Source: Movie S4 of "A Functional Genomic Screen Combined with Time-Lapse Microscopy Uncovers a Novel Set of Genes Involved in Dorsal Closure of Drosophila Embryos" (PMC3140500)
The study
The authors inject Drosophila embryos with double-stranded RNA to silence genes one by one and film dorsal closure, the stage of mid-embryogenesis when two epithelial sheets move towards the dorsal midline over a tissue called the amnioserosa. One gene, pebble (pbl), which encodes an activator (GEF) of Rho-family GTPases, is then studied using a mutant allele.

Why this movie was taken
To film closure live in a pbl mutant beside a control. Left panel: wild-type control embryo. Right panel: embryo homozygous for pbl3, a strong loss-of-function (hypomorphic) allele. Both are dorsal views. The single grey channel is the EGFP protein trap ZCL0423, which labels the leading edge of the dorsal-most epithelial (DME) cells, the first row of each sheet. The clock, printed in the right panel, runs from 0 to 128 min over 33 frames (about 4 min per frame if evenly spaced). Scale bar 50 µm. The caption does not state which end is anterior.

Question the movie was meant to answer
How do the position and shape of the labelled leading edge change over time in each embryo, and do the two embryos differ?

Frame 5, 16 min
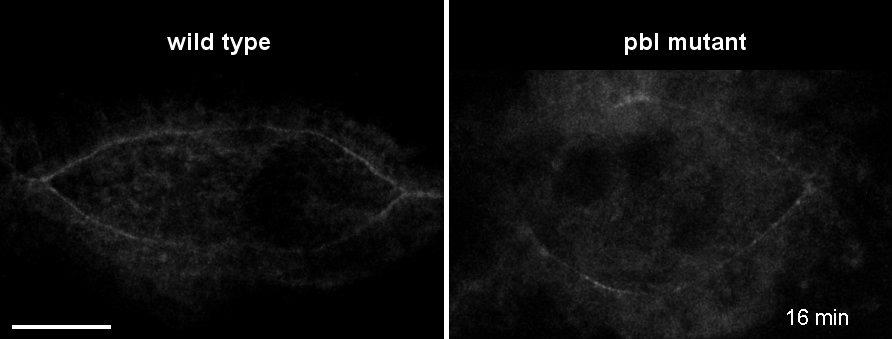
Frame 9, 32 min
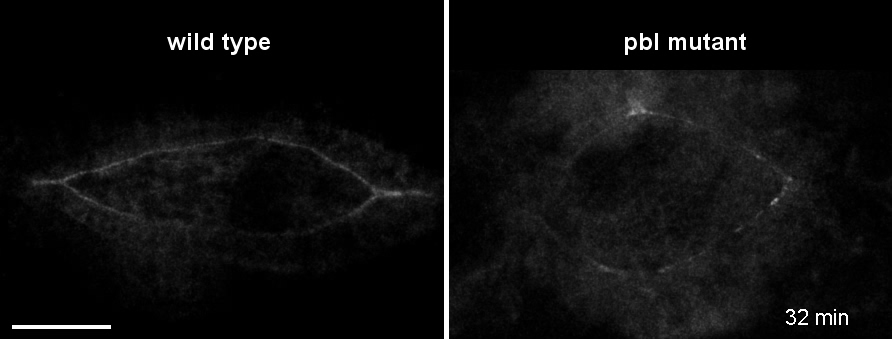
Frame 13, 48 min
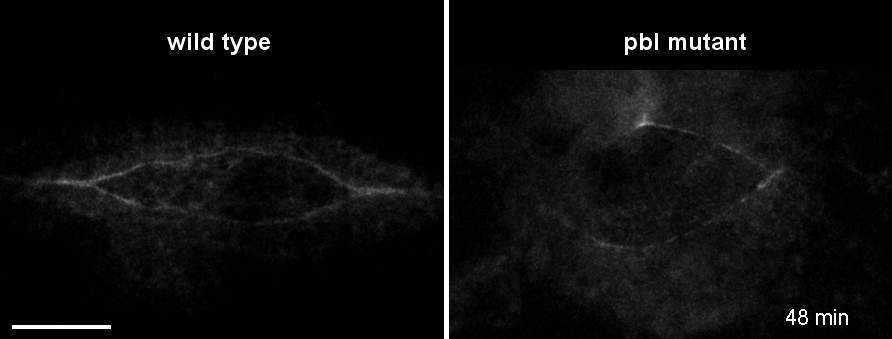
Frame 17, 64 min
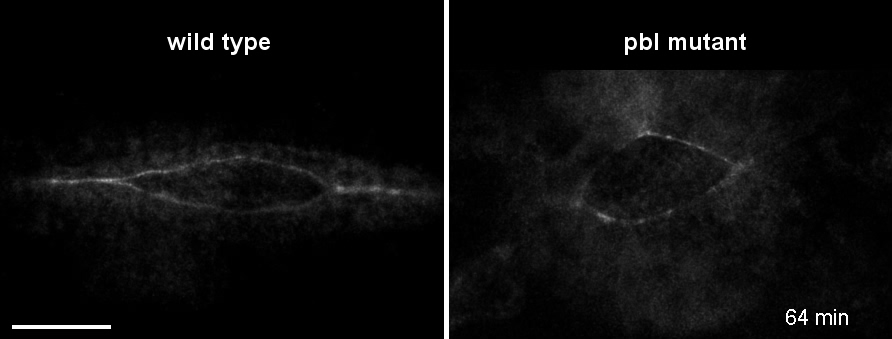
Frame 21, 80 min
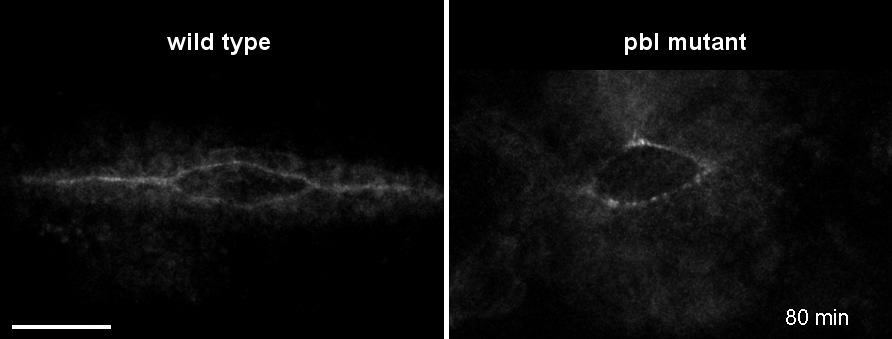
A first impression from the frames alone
The edge shortens between a trackable bead and the notch, but not between that bead and the canthus. A bright marked bead on the notch-side leading edge can be followed in most frames from 28 to 64 min. Its distance to the notch falls from roughly 60 to 30 µm if the scale is shared. From 40 to 60 min its distance to the canthus stays similar or rises slightly (about 20 µm), while the canthus moves inward. Zipping at the canthus should consume the edge there and bring the bead closer to it. The edge instead appears to be lost or contracted toward the notch. This is local evidence, separate from overall shape, that the notch side of the edge shortens most. The bead is blurred after 52 min, so its identity is an inference.

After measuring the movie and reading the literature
One edge stretch by the corner keeps length
In one fly embryo lacking the gene pebble, a marked spot on one closing skin edge stayed about 25 µm from the corner of the hole while the edge on its other side shrank by more than half; a pebble-silenced embryo did not keep any corner stretch to the end, and the cause is untested.

What cannot be shown comes first. The test of cause, following DME membranes and myosin on both sides of the bead in several pbl embryos, cannot be run here. The one repeat test available went against a general claim: in the pbl RNAi embryo of Movie S3, 0 of 4 end segments kept their length (each lost 69-77%), and only one was slow early on, losing 12% in about 34 min.

During closure the sheet edge can lose length by being taken into the seam at a canthus (zipping) or by narrowing of the cells still on the open edge. Beads on the edge can separate these. In the pbl3 embryo I traced the edge from notch to canthus and unrolled it. From 28 to 64 min the bead's distance to the notch falls from 67 to 26 µm; its distance to the canthus does not change (23.5 to 25.3 µm), though the canthus moves about 30 µm inward. Uniform shortening predicts 13 µm. The observation is therefore confirmed for one edge, at one canthus, in one embryo. Before 28 min the distance to the canthus wavered between 26 and 20 µm, and later the bead becomes double, so noise is a few micrometres.

Three of three measured intervals away from the canthus roughly halve: two between bead and notch, and one on the opposing edge. On the opposing edge the bead nearest the canthus moves about 6 µm towards it, so some zipping there is possible. Loss is not confined to the notch.

In wild type (S1) four of four ends were consumed by 61-83%. Of five internal intervals three stayed within 12%, one fell 26% and one rose 46%, the last perhaps from tracker slip. In pbl RNAi one of four internal intervals was unchanged (66 px), two fell about 20% and one fell 48%. Patchy shortening is thus present there, but the contrast with wild type is modest.

The best explanation for this embryo is local narrowing of edge cells with little net consumption beside the bead (0.5). Fan-shaped pbl cells in Movie S6 and Fig. 9 fit it, but in other embryos. Zipping balanced by stretch (0.25), tilt in projection (0.12) and tracking error (0.1) remain.

The paper prints this embryo (Fig. 6E) and plots only hole width and height (Fig. 4), finding zippering normal in pbl RNAi and pbl3 similar. Uneven leading edges and asymmetric zipping are known elsewhere (PMC5344535). What remains new is a small local measurement.

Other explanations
1. Zipping consumes the upper edge but the remaining cells stretch equally, so net length is flat. FOR: b1 broadens and doubles; a faint mark inside b1 may near the canthus (14.8, 13.3, 9.7, 7.7, 3.1 µm, frames 10-14); L1 approaches the canthus on the other edge; transient anterior-posterior elongation of pbl DME cells is reported. AGAINST: the faint mark is near noise and ambiguous after frame 14; needs near-exact compensation. About 0.25.
2. Projection: the canthus end begins tilted (about 57° needed, inference) and flattens. No depth data, not excluded. About 0.12.
3. Bead switch or canthus picking error. FOR: the 20-25 µm jumps in frames 7-10, and b1 becoming double. AGAINST: continuous streak; line-fit canthus within 4 px of the hand pick. About 0.1.
4. Edge lost only at the notch. AGAINST: b1-b2 and L1-L2 also halve. As sole cause about 0.03.

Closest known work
PMC3140500 (source; passages and figures opened): same embryo, round hole, cells converging to points. Left as new: the local edge lengths, and that one end stretch did not shorten.
PMC5344535 (opened, passages): nearest other paper. Heterogeneous leading edge; asymmetric closure from incorrect zipping after HOX loss. Different genes; no bead-to-canthus length in the passages read.
PMC7665897 (opened; keyword search returned no passage): steppke, leading-edge actin and sealing, from abstract.
PMC5339884 (abstract only): Shot and final zippering.
Peralta 2008 was not reached: the id tried, PMC3757437, returned an unrelated paper. Segment-dependent zipping and contraction in wild type is recalled, not checked.

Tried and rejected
Wild-type panel of this movie: too few clear beads, so S1 was used. Rejected: equal-fraction shortening (12.9 predicted, 25.0 measured at 64 min); loss only at the notch. Not rejected: zipping with compensating stretch, projection. Corrected from my first draft: I had written that in pbl RNAi one interval stayed constant 'while others halve'; only 1 of 4 halves. I had also stressed that the opposite edge shortens at the canthus; most of that loss lies in L1-L2, away from it. My claim that flatness holds from 8 min is withdrawn. S3 and S1 intervals come from an automatic tracker started from seeds and were not checked bead by bead; S3 lower edge before frame 30 jumps and was excluded.

